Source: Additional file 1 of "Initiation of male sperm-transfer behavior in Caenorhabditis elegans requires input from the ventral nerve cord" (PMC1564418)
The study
The authors watch adult males mate with hermaphrodites, divide the sperm-transfer step of mating into sub-steps, and use mutants, cell ablation and tissue-specific transgenes to ask which genes and cells control it.

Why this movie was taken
It is part of the basic description of normal sperm transfer, covering its early part. Genotype is not given for the movie; it is presumably the wild-type reference strain (plg-1; him-5). In the mating assays, a virgin adult male (18-24 h after L4 lethargus) was placed with sluggish unc-31 adult hermaphrodites (3-4 days after L4) on a small bacterial lawn. Transmitted light, no fluorescent marker; colors report no label. Methods describe a Zeiss M2-Bio dissecting microscope (up to 660x) and a Sony color digital camera. Single panel; no clock or scale bar; frame interval and playback speed not stated. The paper's terms for male parts include spicules, seminal vesicle, valve region, vas deferens and cloaca; nothing is labeled in the frames.

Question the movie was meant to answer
What can be seen inside the male's reproductive tract during the early part of sperm transfer, where, and when?

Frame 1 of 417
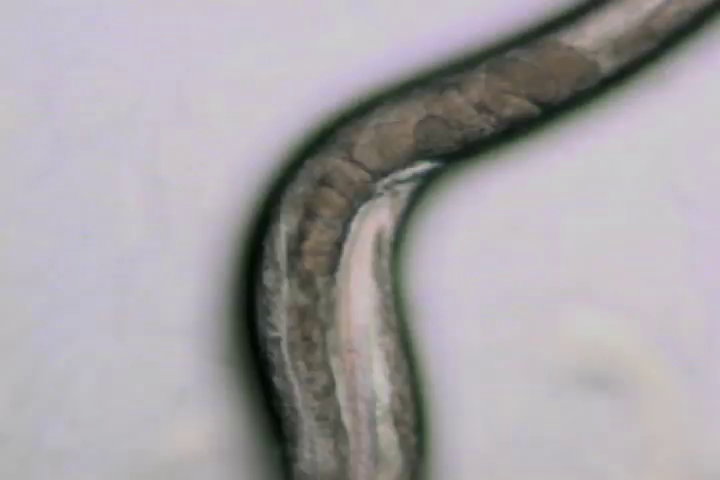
A male is already docked against a hermaphrodite, and his spicules still lie lengthwise inside his tail, so insertion has not visibly happened. In *C. elegans* males, spermatids are stored in the seminal vesicle. A valve region separates this store from the vas deferens, a secretory duct leading to the cloaca at the tail. After the spicules are inserted, sperm pass the valve into the vas deferens, a step called initiation, and then drain into the uterus, a step called release (PMC4103683). The key observation is therefore when and where the contents of the tract begin to move.

The thick, dark trunk is the hermaphrodite, and the large lobes inside it are probably eggs or gut cells. The slender, pale body along the concave side of her bend is the male's posterior. It ends against her flank in a clear, tapering tip, probably the fan pressed over the vulva. A thin tan rod runs forward from that contact, nearly parallel to his long axis, where retracted spicules would lie. A dark strip along his outer flank is probably gut. No stream of sperm is recognisable, though one frame cannot exclude slow movement.

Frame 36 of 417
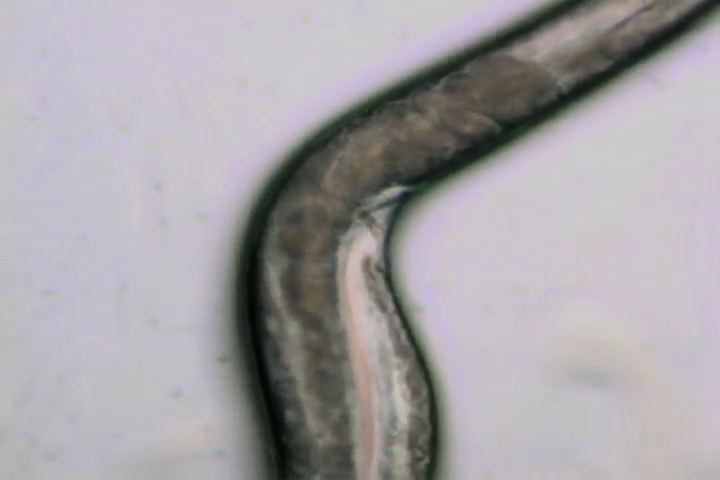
The male is beginning to insert his spicules. From about frame 20 the tan rod in his tail, at first nearly parallel to his long axis, swings round its tail-side end, so that by now it slants across the tail toward her flank, at roughly 80° to it instead of about 45°. A dark tip gathers where the rod meets her. Protractor muscles swing and push the spicules out of the cloaca in this way. A change of focal plane or a slight roll of his tail could add to the change, and the tip is not yet seen beyond her edge.

The hermaphrodite meanwhile slides tail-first by about two fifths of her body width, and his tail tip follows by nearly as much, so contact is kept while he works. Her tissue and his tail move together, so his organs are being carried and no content is seen passing along them. The smooth band between the two bodies narrows as they shift, which does not report filling of a tube. No stream of spermatids appears.

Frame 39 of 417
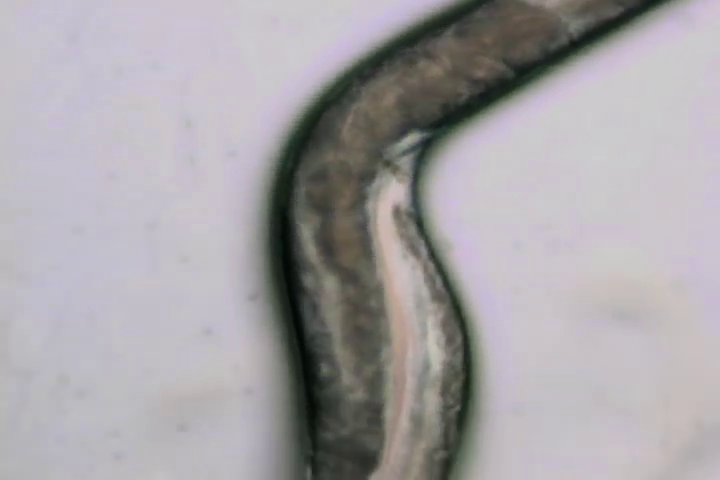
The spicules go on turning toward her while the two bodies otherwise hold still. Over these few frames the rod rotates a little further from his long axis and stays anchored at the same point on her flank, with its dark tip at her edge. This fits continued protractor contraction, though the tip still cannot be placed inside her. Debris on the lawn shifts together with both worms, so nearly all the displacement comes from the field being re-centred.

Her bend keeps about the same angle, which suggests that body-wall muscle is holding tone. The smooth band curving along her dark tissue keeps its course beside the male. Inside his tail, the clear tissue and the dark strip on the outer flank keep their positions, so no sperm stream is visible.

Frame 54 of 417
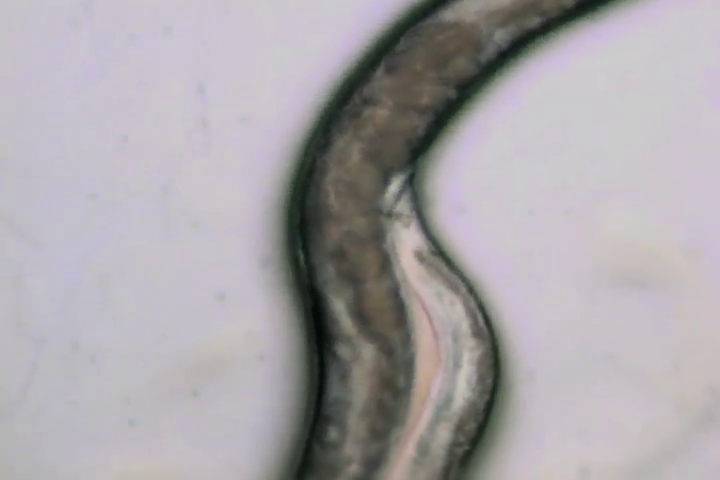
The male's spicules now lie nearly square to the hermaphrodite's flank, and a dark point appears to pass beyond her edge from about frame 47, so insertion has probably just happened. Earlier in the interval the rod still slanted and ended at her surface. Now a darker, thinner line continues from it into her tissue. In other work, partial penetration triggers the SPC motor neurons to hold the protractors in tonic contraction (PMC4103683). Overlap in projection cannot prove depth.

She slides tail-first by nearly half her body width or more, and his tail tip travels with her flank, as expected once the spicules anchor it. Her bend opens as her tissue passes through it, so her body-wall muscles are probably exchanging shortening and relaxation.

The smooth band between the worms widens as his posterior bows away from her, so it is the gap between the bodies. No spermatids are seen moving in his posterior.

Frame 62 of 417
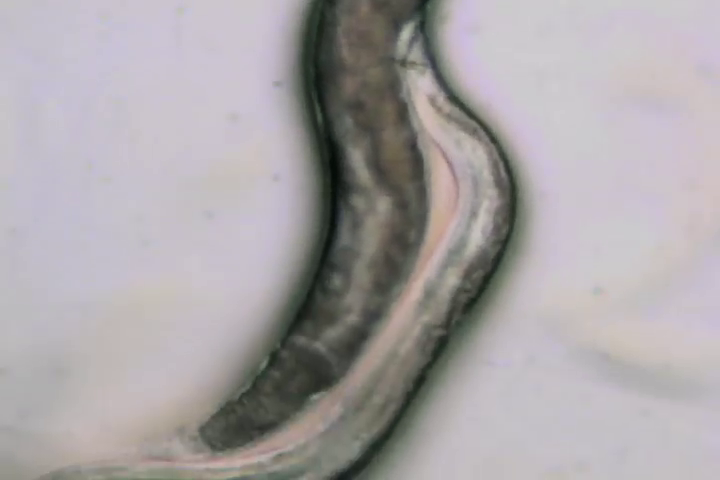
The two worms are pressed together and hold nearly still, with the male's spicules set square to her flank and no visible sperm flow. The rod keeps its right angle to her surface, and its dark, thin end continues into the margin of her tissue. That is what seated spicules should look like, although depth cannot be proved in projection. His tail tip stays beside the same granular tissue, as expected if it is fixed at her vulva.

His body has a dark strip on the outer flank, probably intestine, and a paler textured core that may include the vas deferens. The smooth band between his concave side and her flank is the gap separating them. Lawn debris shifts almost as far as the worms, so re-centring explains most displacement. Her dark gut now ends bluntly, perhaps near her tail, while his pale body continues beyond it.

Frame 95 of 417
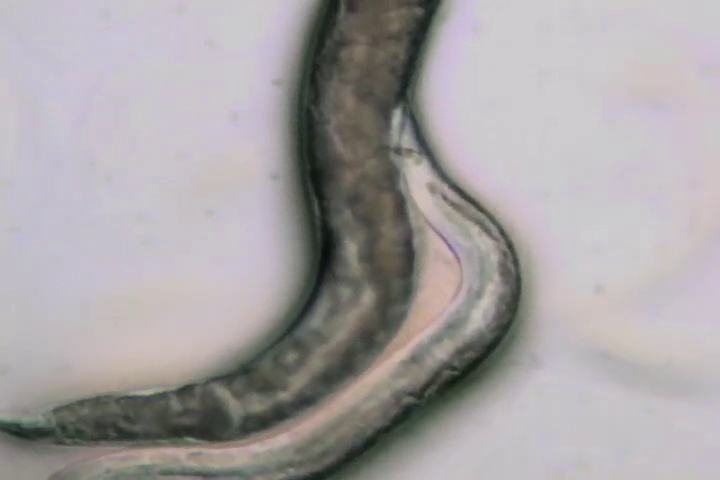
The hermaphrodite is sliding tail-first while the male's tail stays attached to her, so the pair moves as a unit and sperm transfer still has not visibly begun. Lawn debris stays put, so this motion is real; her tissue travels about three quarters of her body width. His tail tip moves with the same patch of her tissue, as expected if it is anchored at her vulva. The short rod stays square to her flank and its dark end keeps its place beyond her edge, so the spicules very probably remain inserted while she moves.

Her intestine ends just before a thin, clear spike with no pharynx, which marks her tail. The gap between the worms widens as his posterior arches away from her. His pale, textured core, probably including the vas deferens, shows no recognisable stream of spermatids. The seminal vesicle cannot be identified.

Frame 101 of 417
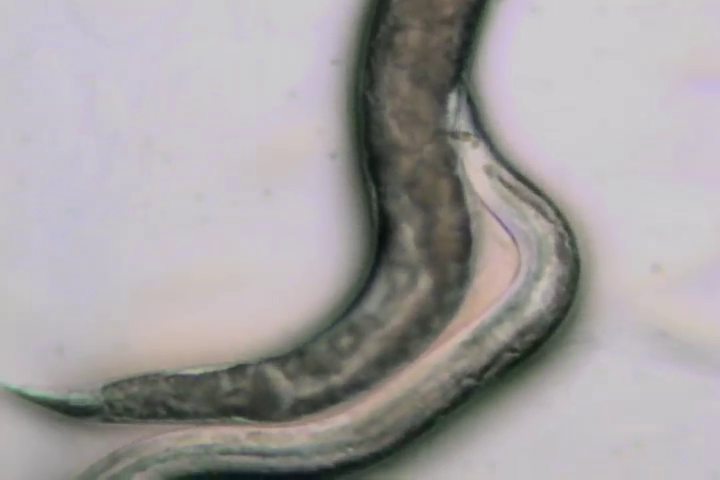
The male is holding still at one spot on his partner, with his spicules probably seated, but no sperm are visibly moving. Lawn debris shifts almost as far as both worms, so re-centring explains most of the displacement, and the hermaphrodite's slide has nearly stopped. His arched posterior also keeps its bend and the gap beneath it, so his body-wall muscle is probably holding steady tone.

The short dark bar keeps its angle, roughly perpendicular to her flank, and its contact with the same patch of her tissue. It lies about five body widths from her tail tip, which is compatible with the mid-body vulva. Both points fit protracted spicules, though their depth of insertion cannot be judged. The clear wedge with fine lines beyond the bar is probably the fan and its sensory rays, pressed against her cuticle.

Along his trunk, the pale core beside the darker gut strip stays unchanged, so release has not visibly begun.

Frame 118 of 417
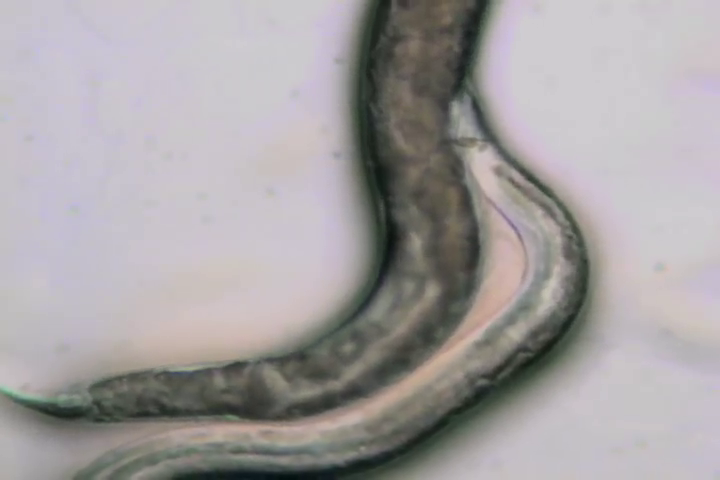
The male keeps his tail docked while the hermaphrodite creeps tail-first again, so contact looks maintained but sperm release has not visibly begun. Her gut end slides backward by a small fraction of her body width relative to the lawn debris, and his tail tip and the short dark bar travel the same way with her flank. His arch bows outward slightly as the tail approaches his more anterior trunk, so his flexible posterior probably absorbs her movement while body-wall muscle keeps the bend.

The bar still meets the same patch of her tissue. It looks slightly flatter and more distinct at her edge, but a small roll or focus change could do this, so it does not show spicules moving deeper.

The pale mottled core beside his gut moves with the bend, with no material advancing toward the cloaca. If this core is the vas deferens, prolonged attachment is so far preceding any visible flow of spermatids.

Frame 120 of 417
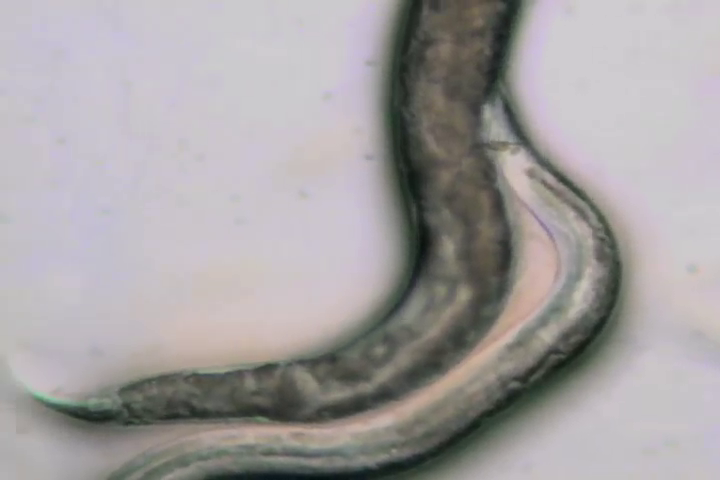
The mating pair holds its position, and the male's reproductive tract shows no visible change. Lawn debris shifts together with both worms, by nearly the same amount, so the field was re-centred and the hermaphrodite's slow backward creep has paused or is too small to detect. His arch and the gap beneath it keep their shape, which fits steady body-wall muscle tone rather than a new search for the vulva.

The short dark bar also keeps its angle and its contact with her flank, so the slight flattening noted before has not progressed into a visible thrust. It still probably marks his spicules. The clear tissue between the bar and the blunt end of his dark internal strip, probably the end of the gut, is where the cloacal region should lie. No granular material enters it, and the pale core further forward stays still, so neither the start of sperm release nor arrival at the cloaca is evident.

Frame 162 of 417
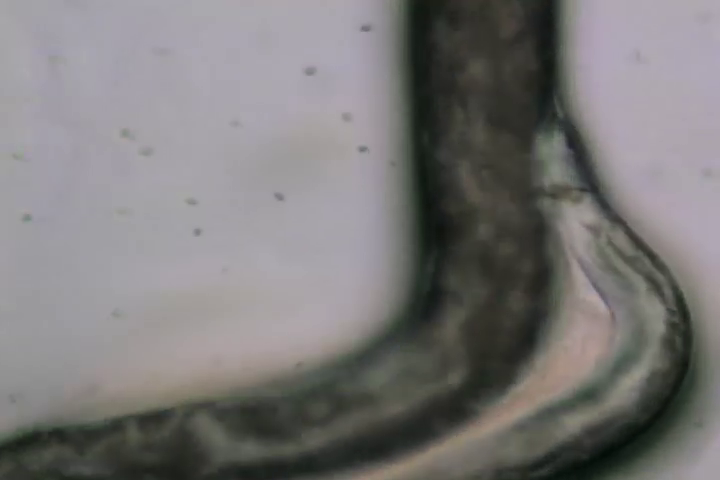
The pair stays docked while both bodies flex, with no sperm flow resolved. After holding nearly still, the hermaphrodite moves tail-first again late in the interval. Measured against lawn debris and allowing for the zoom, the male's contact site travels with her flank by nearly half her body width. Her trunk straightens there and bends more sharply behind it, so her body-wall muscles are probably shifting their contraction pattern.

His arch follows, becoming more angular and bringing its bend nearer his tail. He could be actively tightening his ventral muscles or simply being folded as she moves; these views cannot separate the two. The bar, probably his spicules, keeps its angle and its contact with her flank, so attachment appears to withstand this movement, though insertion depth remains hidden.

His pale core stays alongside the dark gut strip, with no bolus visibly approaching the cloaca. Focus has shifted toward the lawn, so its softened texture is not evidence of emptying, and small early movements could be missed.

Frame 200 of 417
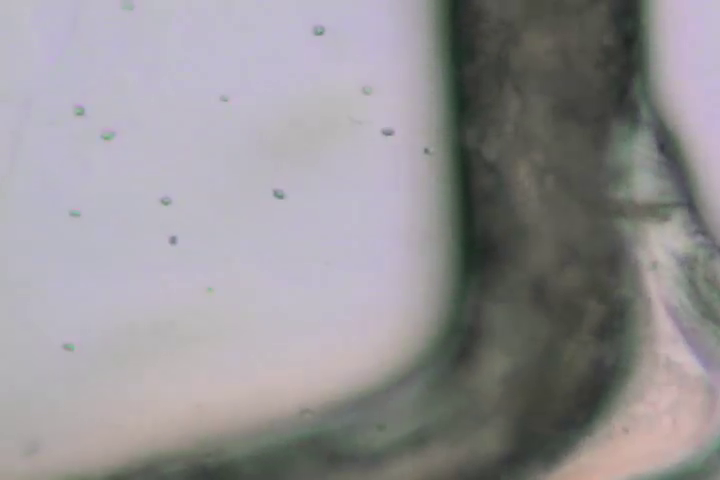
The pair has settled into a stationary hold, with the male's tail still locked to his partner and no sperm visibly arriving at the cloacal end. Allowing for the higher magnification, her flank and his contact site shift by only about a tenth of her body width against the lawn debris, mostly early on, so her tail-first creep has nearly stopped. His ventral bend keeps its distance and angle from the contact site, which fits sustained body-wall muscle tone.

As focus sweeps through the tail, the bar resolves into a crisp, refractile rod crossing his tail base, with its tip overlapping her edge. That is what hardened, protracted spicules should look like, and it strengthens insertion, although overlap in projection cannot prove depth. Protractor muscles are probably holding them out.

Between the rod and the mottled end of his gut, the clear tissue shows no advancing material. His more anterior trunk has left the view, so release from the seminal vesicle could begin unseen.

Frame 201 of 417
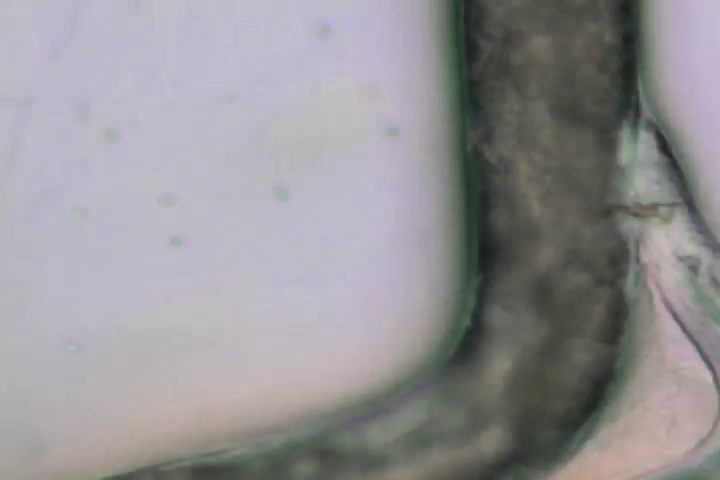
The pair does not visibly move over this single frame step. The male stays docked, with no sperm seen approaching his cloaca. The lawn debris blurs while both worms' cuticles sharpen, so the change is one of focal plane. The apparent narrowing of the hermaphrodite's trunk and the new texture in both animals are therefore not contraction or filling.

The sharper plane does help with the anatomy. The rod across his tail base keeps its position and angle, and its thinner end continues past the hermaphrodite's cuticle line into the dark margin of her flank, in focus together with that edge. This favours spicules seated in the vulva over spicules lying above or below her, although the vulval lips themselves are not resolved.

Forward of the rod, his clear tail tissue contains a small dark patch near the end of the gut. It was blurred before, so it cannot be read as newly arrived material. The seminal vesicle and valve region remain out of view.

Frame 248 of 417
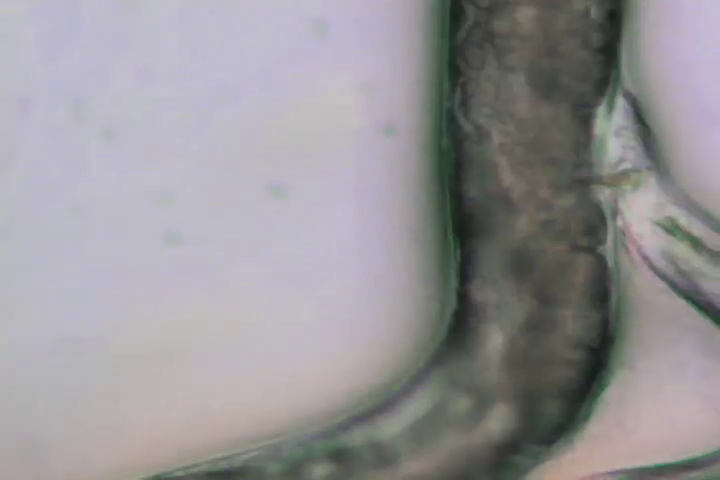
The male's spicules are almost certainly lodged in the hermaphrodite, keeping his tail anchored while his posterior swings outward. With her internal tissue in sharper focus, the rod continues as a dark point well inside her flank, at about the same plane as her cuticle edge. This strengthens insertion, though a second dark notch further along the same flank leaves the exact vulval opening uncertain.

His near flank now leaves the tail at a wider angle, and the gap between the worms opens, so his ventral bend has probably relaxed or been displaced. The rod tilts slightly but keeps its place in her tissue. Later she slides head-first, reversing her earlier tail-first creep, by roughly a sixth of her width against stationary debris, and his tail travels with her. The anchor therefore holds against movement in either direction.

The patch in his clear tail resolves into an elongated streak that keeps its distance from the rod. It could be rectal or cloacal tissue, but it does not behave like advancing sperm. His seminal vesicle remains out of view.

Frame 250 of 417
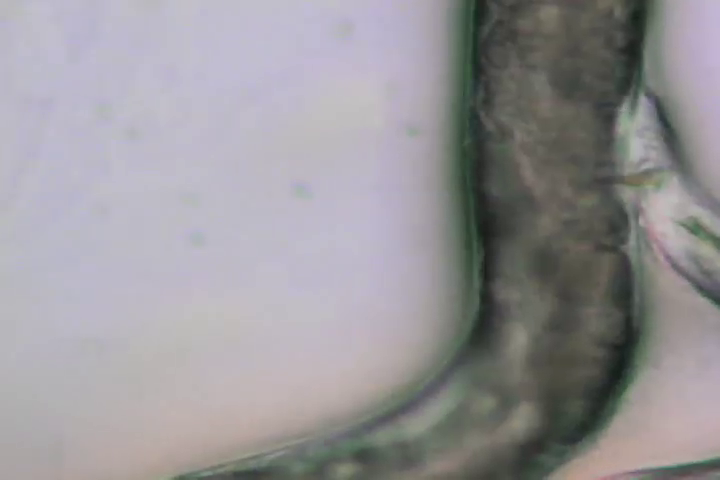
The pair does not visibly change over these two frame steps. The lawn debris and both worms shift together by the same amount, so the field was re-centred and neither animal moved measurably. The rod, almost certainly his spicules, keeps its angle and its dark inner tip stays at the same place inside the hermaphrodite's flank. The second notch along her flank also keeps its distance from it. This fits spicule protractor muscles holding steady contraction, with no visible thrust or withdrawal.

The streak in the male's clear tail tissue keeps its length and its spacing from the rod, and no granular material enters the tissue between them, so sperm have not visibly reached the cloacal region. Such a short interval says little about slower movement, and the shift leaves even less of his trunk in view. The seminal vesicle and valve region remain unseen, so release there can be neither shown nor excluded.

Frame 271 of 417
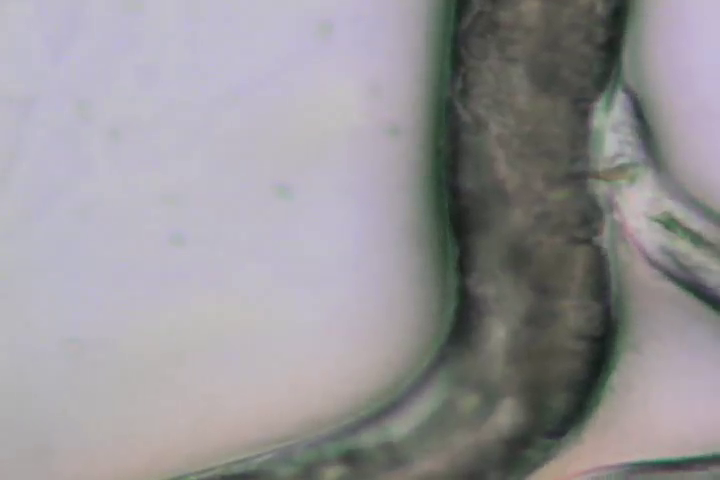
The spicules hold the male's tail to the hermaphrodite through another small movement, and sperm are still not seen reaching the cloaca. Against the lawn debris, her tissue slides lengthwise by only about a twentieth of her body width, mostly early in the interval, then nearly stops. The rod, almost certainly his spicules, travels with her flank and keeps its spacing from the second notch. Her body-wall muscle probably produces the creep. A steady rod through it fits tonic contraction of his spicule protractors, with no repeated thrusting.

Late on, the field is re-centred, bringing slightly more of his tail into view. The dark streak continues forward beside a second dark line, so it looks like part of an elongated internal structure, perhaps rectum or the end of the gut, rather than a discrete bolus. It keeps about the same distance from the rod, and the clear tissue between stays empty of granular material. The seminal vesicle and valve region remain out of view.

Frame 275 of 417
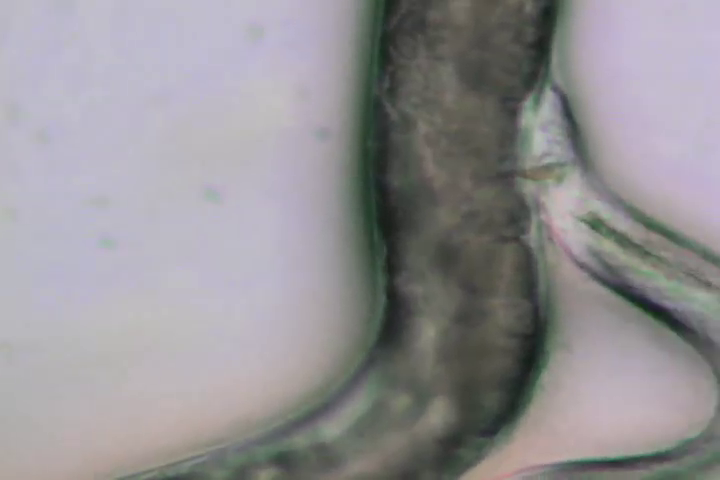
The docked pair barely moves, and the male's reproductive tract shows no visible flow. Lawn debris shifts almost exactly as far as both worms, so the field was re-centred to follow his trunk. Any lengthwise creep is only a few hundredths of the hermaphrodite's width, near the limit of detection. The rod, almost certainly his spicules, keeps its angle and its dark inner tip in her flank, as sustained protractor contraction would produce.

More of his posterior is now in view. His near flank curves back in a tight bend and closes off the gap between the worms, so his ventral arch is still present despite the wider angle at his tail. The dark streak runs forward as a long line beside paler tissue, which strengthens the reading of a continuous structure, perhaps gut or the lumen of a duct, and argues against a sperm bolus. The tissue between it and the rod stays clear. The seminal vesicle and valve region still cannot be identified.

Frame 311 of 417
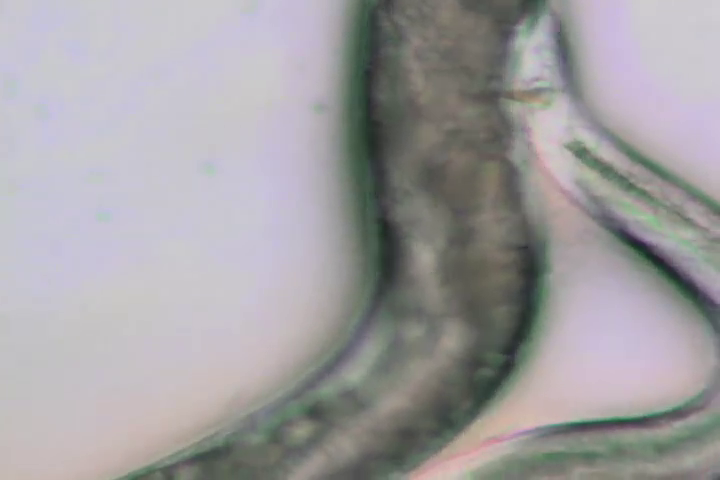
The hermaphrodite crawls head-first and carries the male's anchored tail with her, but no sperm flow appears in his visible posterior. Measured against lawn debris, her tissue slides by about a third of her body width, fastest at first and then slowing almost to a stop. Her own bend advances much less than her tissue, as in undulatory crawling driven by body-wall muscle. The rod, almost certainly his spicules, moves as far as the second notch in her flank, so the anchor does not slip.

His ventral arch stays nearly in place on the lawn, so the stretch between arch and tail lengthens by about a fifth. His body is probably being drawn through the bend, which lets his posterior pay out slack without straining the attachment.

The dark streak travels with the rod, and the tissue between them stays clear. More trunk beyond the arch has come into view, but neither seminal vesicle nor valve can be recognised there.

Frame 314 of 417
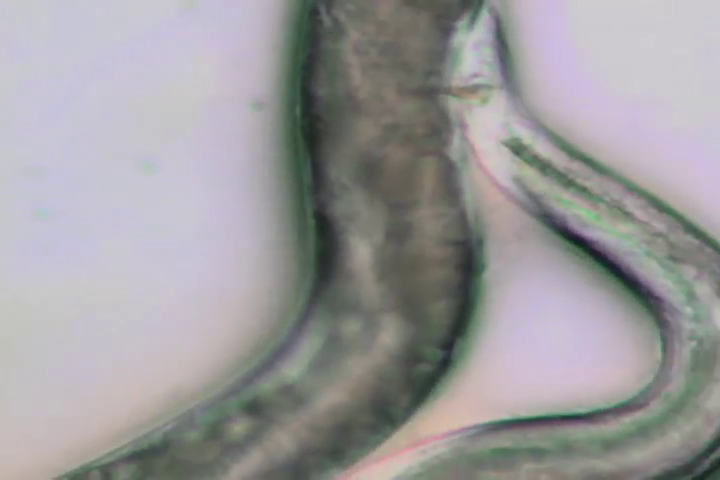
The mating pair holds still, and the male's reproductive tract shows no visible flow. The lawn debris and both worms shift together almost exactly, so the field was re-centred toward the male. Any remaining creep of the hermaphrodite is only one or two hundredths of her body width, which means her earlier crawl has all but stopped. The rod, almost certainly his spicules, keeps its angle and its seat in her flank, consistent with sustained protractor contraction.

The re-centring brings his whole ventral arch into view. His pale, finely textured interior continues around the bend beside darker lines, so the organs in his posterior appear unbroken where the body folds sharply. The vas deferens probably runs within this tissue, but its walls cannot be separated from gut, and no bolus can be picked out. The dark streak keeps its distance from the rod, and the tissue between them stays clear. The seminal vesicle and valve region still cannot be identified.

